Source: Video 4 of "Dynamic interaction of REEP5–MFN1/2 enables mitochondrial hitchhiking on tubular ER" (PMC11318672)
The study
The authors ask whether REEP5, a protein that shapes tubules of the endoplasmic reticulum (ER), and the mitochondrial proteins MFN1 and MFN2 have a physical relationship, and whether this matters for mitochondria.

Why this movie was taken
It examines the C-terminal tail of REEP5 on its own, as three tandem copies (3XREEP5 CT). It shows a live mouse embryonic fibroblast lacking MFN1 and MFN2 (double knockout), transfected with mEmerald-3XREEP5 CT (green), HaloTag-MFN2 (red, labels mitochondria) and mCherry-KDEL (grey, ER marker). Left: merged whole-cell view with boxes 1 and 2. Right: enlargements of box 1 (top row) and box 2 (bottom row), each split into MFN2, 3XREEP5 CT and KDEL. White arrowheads mark positions chosen by the authors. Laser-scanning confocal, one frame every 3 s, printed clock 0 to 42 s. Scale bars 5 µm (whole cell) and, per the video caption, 1 µm (enlargements; the matching figure says 2 µm).

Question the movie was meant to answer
Where is the REEP5 tail fragment in the cell, relative to the MFN2 and KDEL signals, over time?

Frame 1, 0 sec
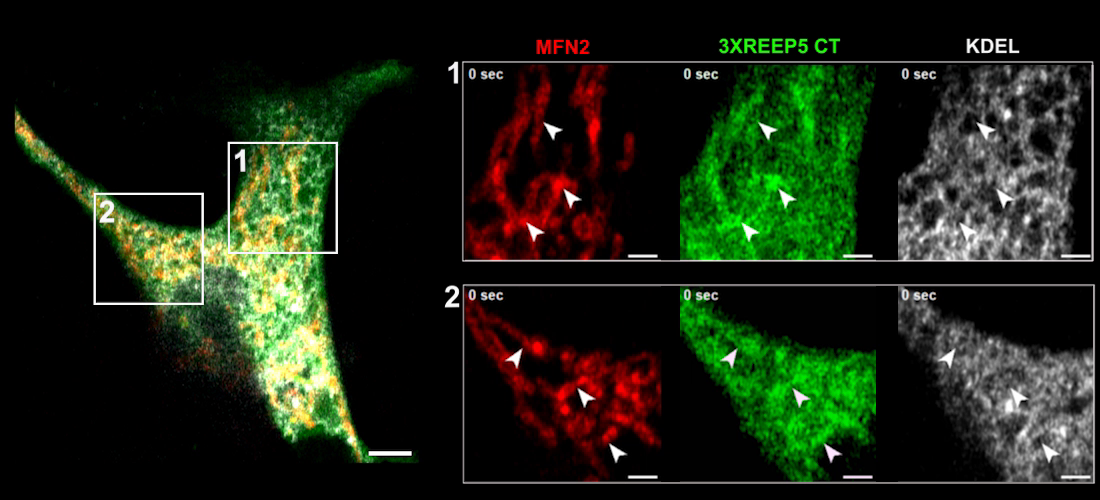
The ER and mitochondria in this fibroblast are separate membrane systems that touch at contact sites, where lipids and calcium are exchanged and mitochondrial position and division are influenced. Full-length REEP5 sits in the ER through hairpins that curve the membrane into tubules, with its C-terminal tail facing the cytosol (PMC7031342). MFN2 is a GTPase of the mitochondrial outer membrane that drives fusion, and part of it also faces the cytosol, so the two could meet across the gap. The tail expressed without the hairpins should lack its ER anchor, which tests whether it can find MFN2 by itself.

Cells without either mitofusin usually have fragmented mitochondria. Here HaloTag-MFN2, the only mitofusin present, marks long tubules in box 1 and more short, curled and clumped mitochondria in box 2, so fusion is probably at least partly restored. KDEL reveals a dense ER meshwork with dark gaps. The tail does not reproduce that mesh: much of it fills the cytoplasm diffusely, as a soluble protein would, but over MFN2-labelled mitochondria it is about 1.7 times as bright as over MFN2-free cytoplasm in box 1 and about 1.8 times in box 2, on the display scale. In box 1 it makes readable strands and an arc; in box 2 the mitochondria are packed, so the equally good match is harder to see as shapes. This suggests a mitochondria-associated pool above a free pool, though co-localization at this resolution cannot prove direct binding.

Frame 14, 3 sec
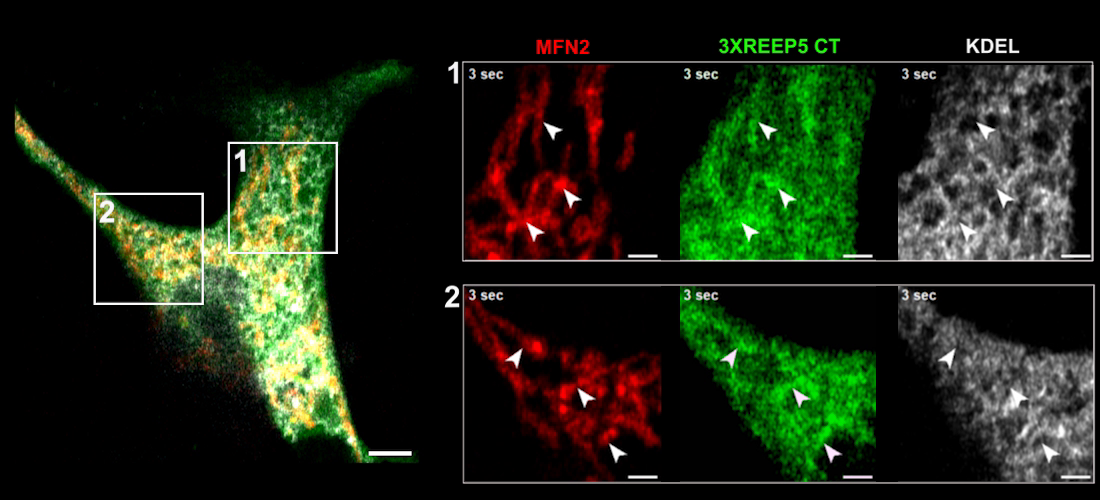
The tail stays concentrated along mitochondria while the organelles around it shift slightly. In box 1 the MFN2 arc and long tubules bend a little but keep their overall layout, and the tail remains enriched near the two lower arrowheads, although its strands stand out less from the surrounding cytoplasm. In box 2 the patches by the middle and lower arrowheads also persist.

A small soluble protein normally diffuses across a micrometre in well under a second, so a chance local excess should have dispersed within 3 s. The tail molecules are therefore probably held at mitochondria, or continually exchanging between a bound and a free pool; this movie cannot tell which.

The ER rearranges more visibly: the KDEL mesh redraws several of its gaps in box 1, probably as tubules slide and sheets reshape. The tail does not take on this changing mesh pattern, which favours mitochondrial over ER association. No clear mitochondrial fusion or division is resolved.

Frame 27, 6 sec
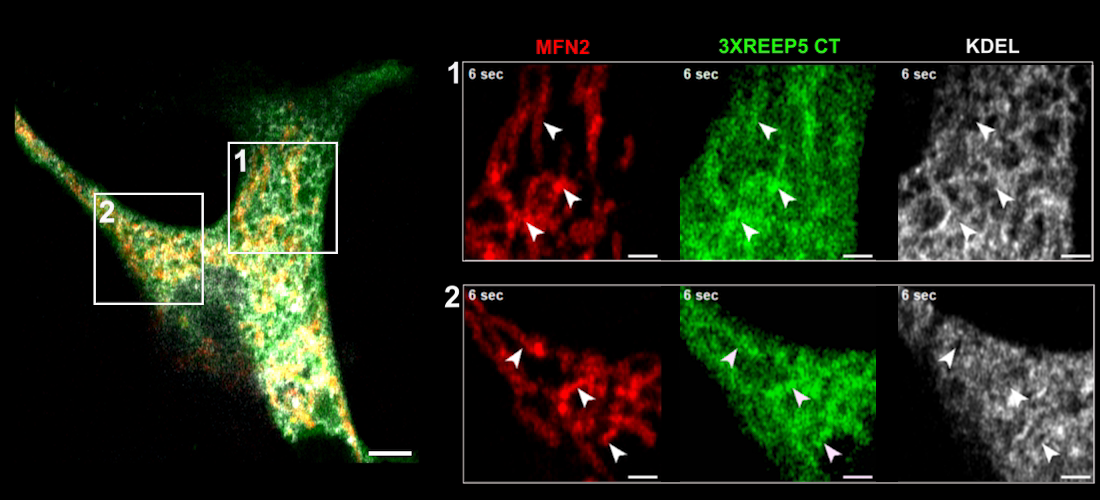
The tail stays enriched at mitochondria as they shift position. In box 1 the MFN2-labelled mitochondria by the two lower arrowheads rearrange into a more ring-like outline, and the tail remains concentrated there, with a clearer arc near the middle arrowhead. A tail strand also still runs along the long MFN2 tubule nearer the cell edge. Keeping this match as mitochondria move fits molecules held at the outer membrane, or rebinding there, better than a fixed pocket of cytosol.

In box 2, the separate MFN2-bright pieces by the middle arrowhead line up into one curved mitochondrion, and the tail is bright along it too, as closely matched as anything in box 1. KDEL there is no brighter than around it, so this site favours mitochondria over ER. The pieces may have joined, or simply come into line in focus.

The ER also remodels: a KDEL-bright rim stands out around the large gap beside the lowest box 1 arrowhead, a gap already present at 0 s, while the round gaps higher up are less distinct. The tail does not outline this rim as a whole. KDEL is bright at the arrowhead itself, so that spot alone cannot separate ER from mitochondria. The ring-like outline could be a bent tubule or overlapping mitochondria, so it is not evidence of fusion.

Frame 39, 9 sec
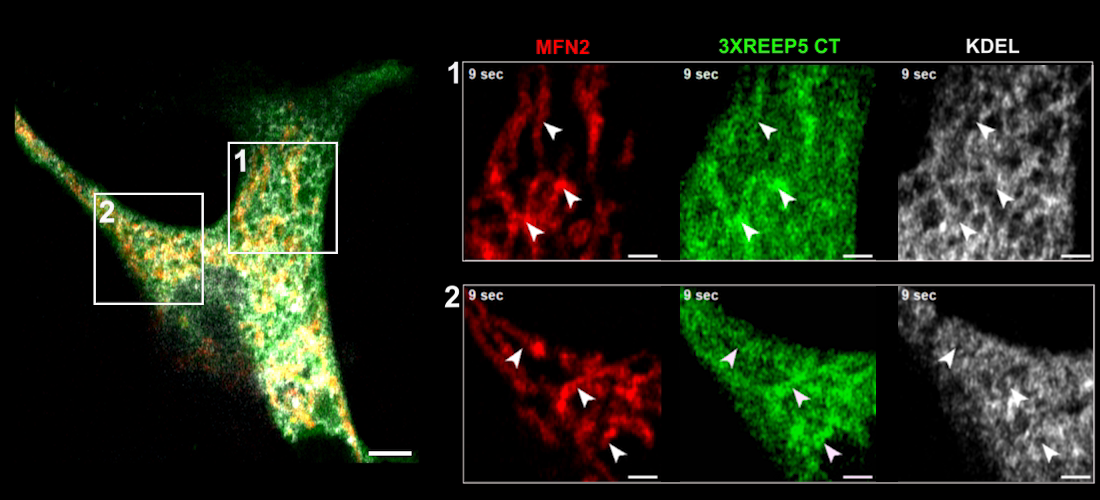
The tail stays with the mitochondria, and the clearest test against the ER is the arc by the middle box 1 arrowhead: the tail there is about twice as bright as in nearby MFN2-free cytoplasm, while KDEL is no brighter than its surroundings. The lowest arrowhead remains a poor test. The KDEL-bright rim beside it stands out less than at 6 s, but the gap it borders persists almost unmoved and KDEL is still bright at the arrowhead, so the tail there could lie on mitochondria, on ER or where the two touch.

In box 2, the MFN2-labelled mitochondrion by the middle arrowhead is now one curved strand, and the tail forms a matching band along it. The tail's streak by the upper arrowhead fades toward the cytoplasmic level although MFN2 there stays bright. That could be uneven binding, but a dip in a single noisy frame is at least as likely. The MFN2 network bends slightly without a clear fusion or division.

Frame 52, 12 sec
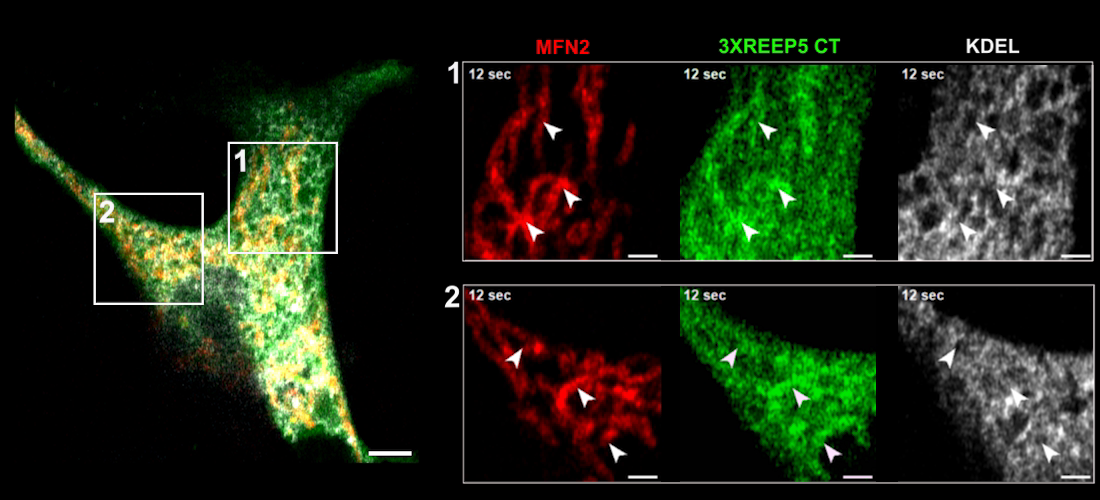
The tail's mitochondrial association extends beyond the marked spots. Along the cell-edge side of box 1, the tail now forms a more continuous strand that follows the long, bent MFN2-labelled tubule over several micrometres. Such a shape is hard to explain by a pocket of cytosol and fits a pool spread along the outer membrane. MFN2 along this tubule stands out slightly more as well, so the mitochondrion may have moved further into focus, and this need not mean new recruitment. The enrichments at the two lower arrowheads persist.

In box 2, the MFN2-labelled mitochondrion by the middle arrowhead looks more like a hook, and the tail follows its upper limb as a clear band and its lower limb more patchily. KDEL is not raised along it. The hook could be bending or overlap, so it does not establish fusion.

The ER keeps the large KDEL-poor gap beside the lower mitochondria of box 1 while smaller gaps around it change. The tail does not trace their borders, which again argues against general ER association, although local ER–mitochondria contacts remain possible.

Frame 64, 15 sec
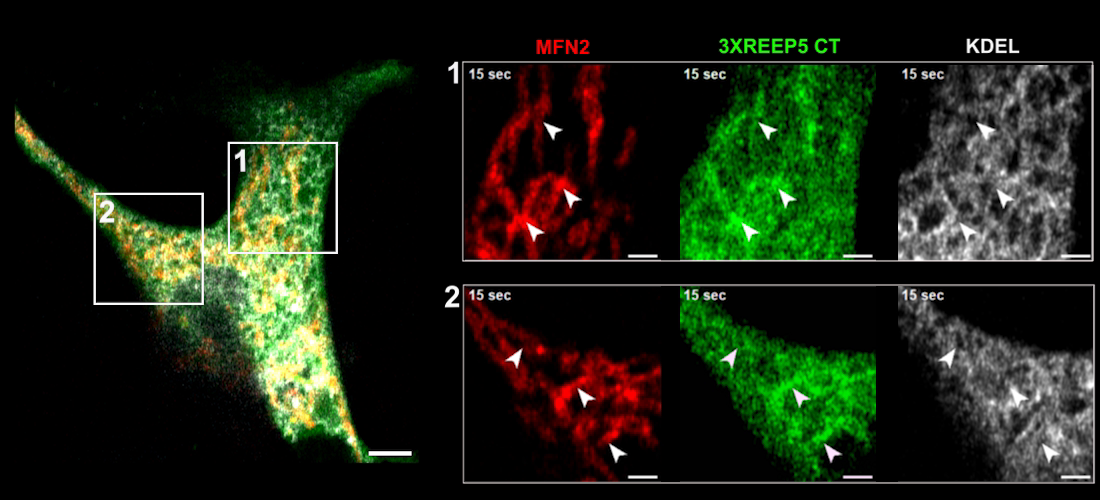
The tail stays with the mitochondria as the crossing by the lowest box 1 arrowhead sharpens. The MFN2-labelled tubule that runs down from the cell edge has reached this place since 0 s; what changes is that the near limb of the curled mitochondrion brightens, so the two now read as an X. The tail forms the same oblique strand and is brightest at the crossing. More outer membrane in one small volume could account for the brightness, so it need not mean new recruitment or fusion. By the middle arrowhead, the mitochondrion looks more like a closed loop, and the tail is raised along nearly all of its bright upper arc.

The ER surrounds a distinct KDEL-poor gap beside the lowest arrowhead, over 1 µm across, that has been there since 0 s. The tail inside it is at the level of the free cytoplasmic pool, so the gap is open to cytosol rather than filled by something that clearly excludes the tail. KDEL is bright at the crossing, so this site cannot separate ER from mitochondria, but the tail does not encircle the gap as KDEL does.

In box 2, the tail's enrichment by the lower arrowhead remains a short strand roughly along an MFN2-labelled mitochondrion. The hook by the middle arrowhead is less distinct, which supports bending or overlap over a stable fused shape.

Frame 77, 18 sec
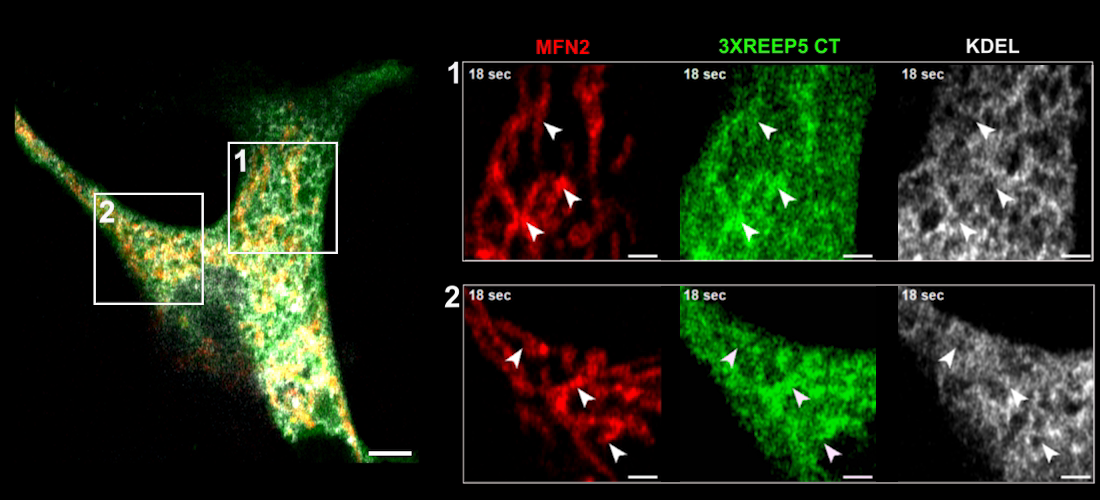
The tail keeps its place at the box 1 crossing, where MFN2-labelled mitochondria still meet or overlap by the lowest arrowhead and the tail forms a broad patch. The KDEL-rimmed gap beside it persists with little change, so this interval offers no new test there. The curled mitochondrion is the better one: the tail runs as an arch between the two lower arrowheads along its MFN2-labelled outline, and KDEL shows no such arch. Persistence of the crossing for 3 s does not show that the membranes have fused.

In box 2, the tail's enrichment by the middle arrowhead broadens, and separate patches stand out toward the concave cell edge, where short MFN2-labelled mitochondria lie. MFN2 also begins to show a faint link across the gap between the bright mitochondrion by the upper arrowhead and the strand by the middle one, with more tail along it. All three signals are somewhat brighter in box 2 than at 15 s, so focus may contribute.

The small MFN2-labelled ring in lower box 1 carries the tail as well. It shows a weak filled patch rather than a ring, in a place where KDEL is low. A partly resolved mitochondrion, or tail in the cytosol it encloses, could give this look.

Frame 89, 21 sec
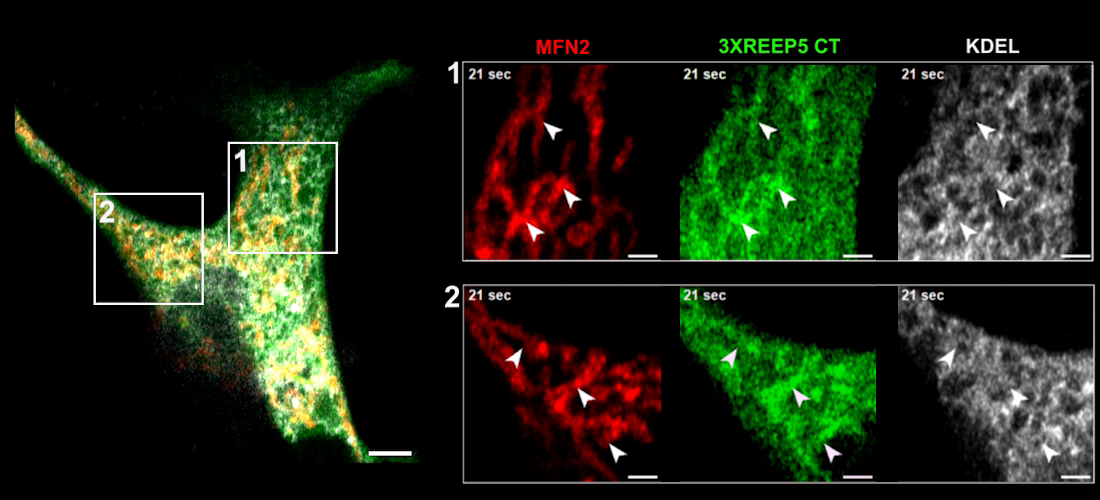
The tail goes on tracing a single mitochondrion. In box 1 its arch between the two lower arrowheads, present at 18 s, still follows the curled MFN2-labelled mitochondrion there and is raised along nearly all of its bright upper arc. A match along a curve is harder to get by chance than one at a point, so it supports a pool spread along the outer membrane.

The tubule that comes down to the lowest arrowhead keeps both its MFN2 and its tail signal, so the crossing is unchanged. The small MFN2 ring in lower box 1 persists with its weak filled tail patch.

In box 2 the tail follows the MFN2-rich strand by the middle arrowhead as an oblique band, far brighter than the cytoplasm on either side. MFN2 still marks only a faint link between this strand and the mitochondrion by the upper arrowhead, and the tail there has fallen back to the cytoplasmic level. The KDEL mesh redraws small gaps without a matching change in the tail.

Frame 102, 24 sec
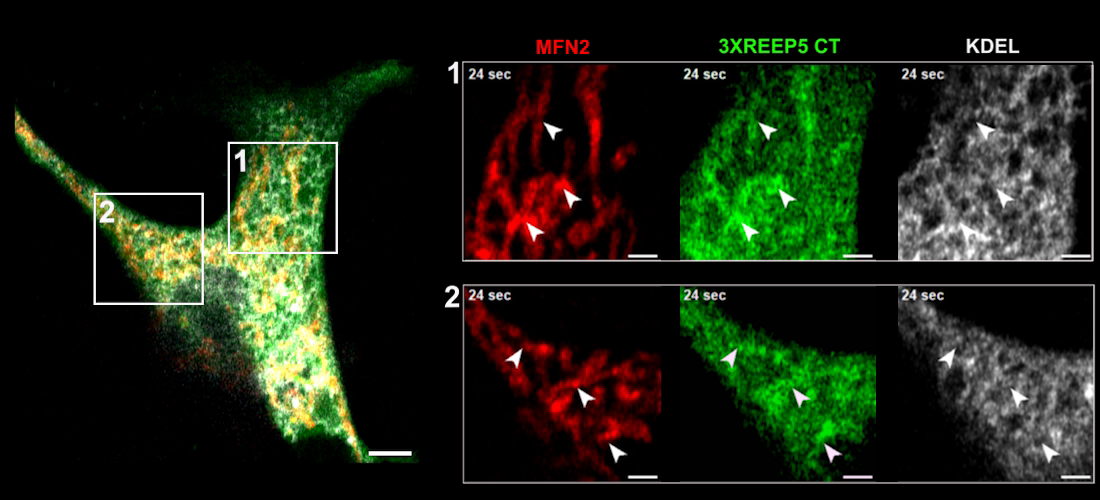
The tail stays on the curled mitochondrion in box 1, where its arch between the two lower arrowheads stands out a little more as MFN2 there brightens too, so more membrane or better focus explains it without new recruitment. The crossing by the lowest arrowhead continues, with tail and MFN2 both bright. KDEL is bright there as well, as it has been in most frames, so an ER–mitochondria contact is possible and this spot cannot separate the two. KDEL does not trace the whole arch.

In box 2, all three signals dim together, the tail by about a fifth, so most likely the focus has shifted in this thin part of the cell. The tail's strand by the middle arrowhead looks diffuse for that reason: relative to the cytoplasm beside it, it is as bright as before, so nothing suggests release. A compact tail patch remains by the lower arrowhead. A C-shaped mitochondrion nearby sharpens in MFN2, and the tail is raised along it too.

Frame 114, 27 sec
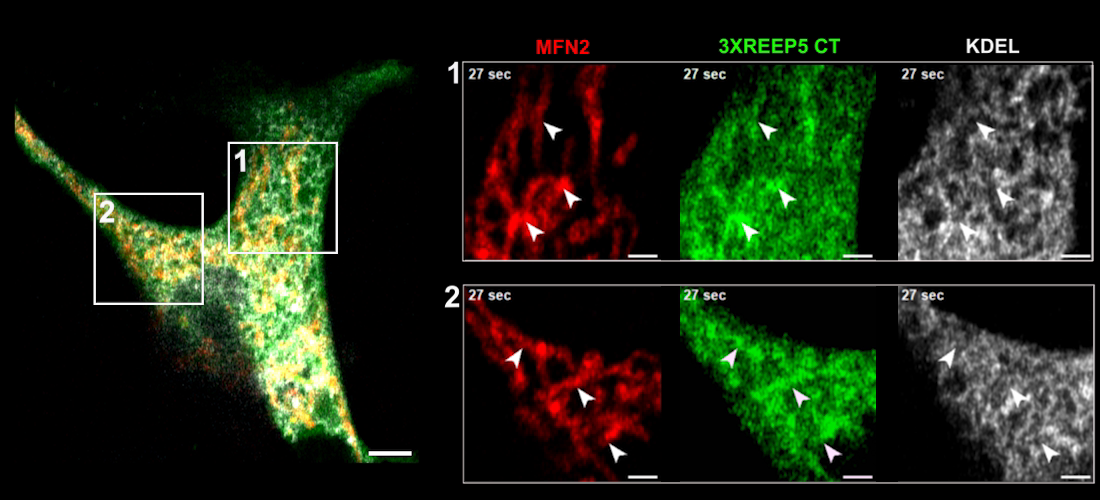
Mitochondria reconnect their layout in box 2, and the tail goes with them. An MFN2-labelled tubule now bridges the gap between the bright mitochondrion by the upper arrowhead and the strand by the middle one, where almost no MFN2 lay at 0 to 12 s and only a faint link at 18 to 24 s. The tail along this new bridge rises clearly above the cytoplasm on either side, while KDEL there is unchanged. A pool carried on, or quickly binding to, the arriving mitochondrion explains this better than an ER pool. The bridge may have grown, slid or tilted into focus, and the images do not show whether it fused at either end.

All three signals in box 2 also recover from the dimming at 24 s, so the clearer oblique strand by the middle arrowhead and the broader patch by the lower one are mainly a return of focus.

In box 1, the tail still follows the MFN2 arch between the two lower arrowheads along its whole bright length, and stays concentrated by the lowest one. KDEL remains bright at that arrowhead, so it is still no test of ER against mitochondria.

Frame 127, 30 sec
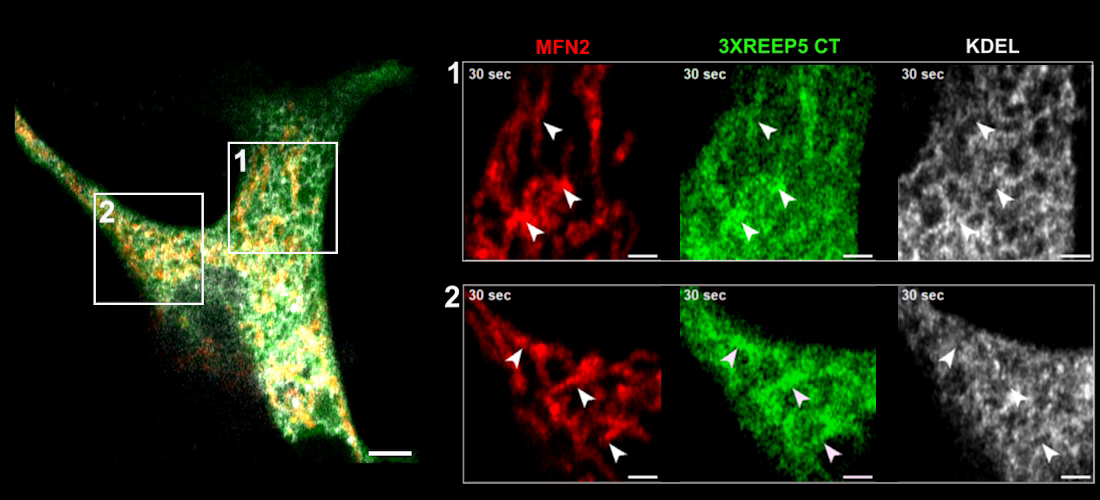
The tail follows the rearranged mitochondria of box 2. By the upper arrowhead, the patches seen at 27 s merge into a band along the concave cell edge where MFN2 marks elongated mitochondria, and the band now covers nearly all of their MFN2-bright area. The MFN2-labelled bridge from there to the strand by the middle arrowhead is more complete, and the tail remains raised along it. MFN2 also gained ground by the upper arrowhead between 24 and 27 s, so mitochondria moving into place or into focus explain the band better than new binding to mitochondria already there. KDEL forms no matching band.

The strand by the middle arrowhead persists. KDEL is also bright close to that arrowhead, so an ER contact is possible at that spot, but not along the strand.

In box 1, the tail stays on the long cell-edge tubule and by the lowest arrowhead, where its patch looks broader. The MFN2 arch looks more filled in, probably from overlap or bending. The ER mesh shows clearer rounded gaps that the tail does not outline, which again argues against general ER association.

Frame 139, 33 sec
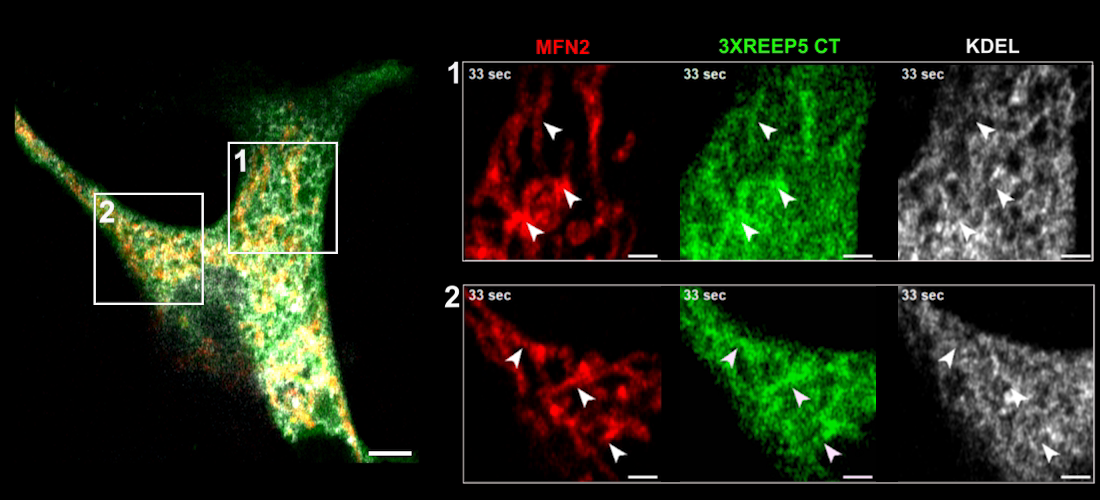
The tail holds its place on the box 2 mitochondria. The band along the concave cell edge still covers almost all of the MFN2-bright membrane by the upper arrowhead, the bridge to the strand by the middle arrowhead keeps both signals, and that strand stays well above the cytoplasm beside it, far longer than an unbound local excess should survive. Small breaks in these bands come and go from frame to frame, as expected for a dim signal, and need no change in binding. By the lower arrowhead the tail forms a bright short strand beside an MFN2-rich mitochondrion.

In box 1, the curled MFN2-labelled mitochondrion opens into a clearer loop, so its filled-in look was probably overlap. The tail follows nearly all of the loop's bright upper arc and stays concentrated by both lower arrowheads. The small MFN2 ring nearby still carries its weak filled tail patch. The rounded ER gaps lose definition without a matching change in the tail.

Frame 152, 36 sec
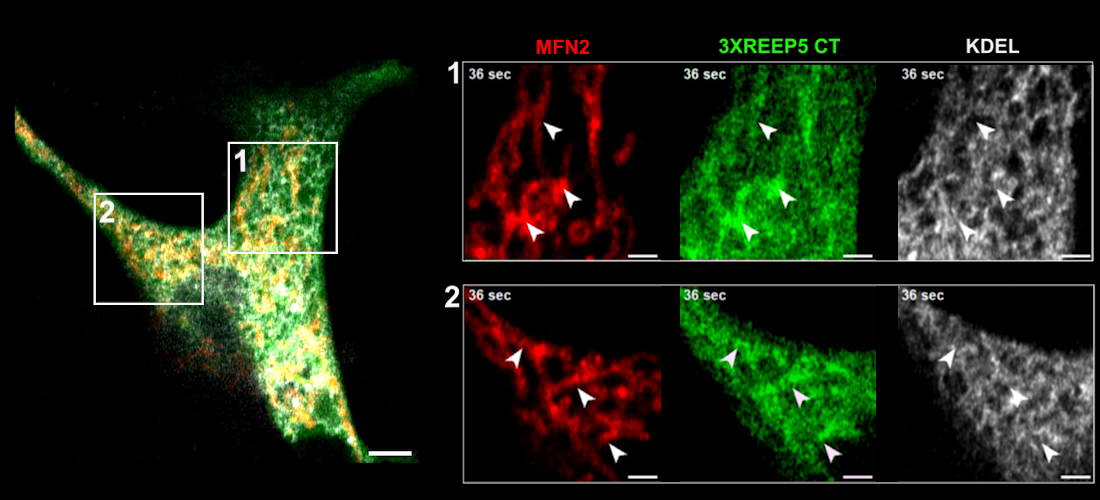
The tail keeps covering the curled mitochondrion in box 1, in a nearly continuous arch from the middle arrowhead round to the lowest one along the MFN2-labelled loop. The loop barely changes shape. The arch stands out slightly more than at 33 s, within the frame-to-frame scatter, so no gain in binding needs explaining. Along the cell-edge tubule the lower part weakens a little in both MFN2 and tail, as it would if the mitochondrion were moving or leaving focus. The small MFN2 ring keeps its weak tail patch.

The ER runs as a KDEL-bright oblique streak by the lowest arrowhead, so that spot stays ambiguous, and the large gap beside it is closing. KDEL does not trace the arch, so the arch still favours mitochondria.

In box 2, the tail's strand by the middle arrowhead looks broader, but it is still nearly twice as bright as the cytoplasm beside it and lies along the MFN2-labelled tubule. The bridge toward the upper arrowhead also keeps both signals.

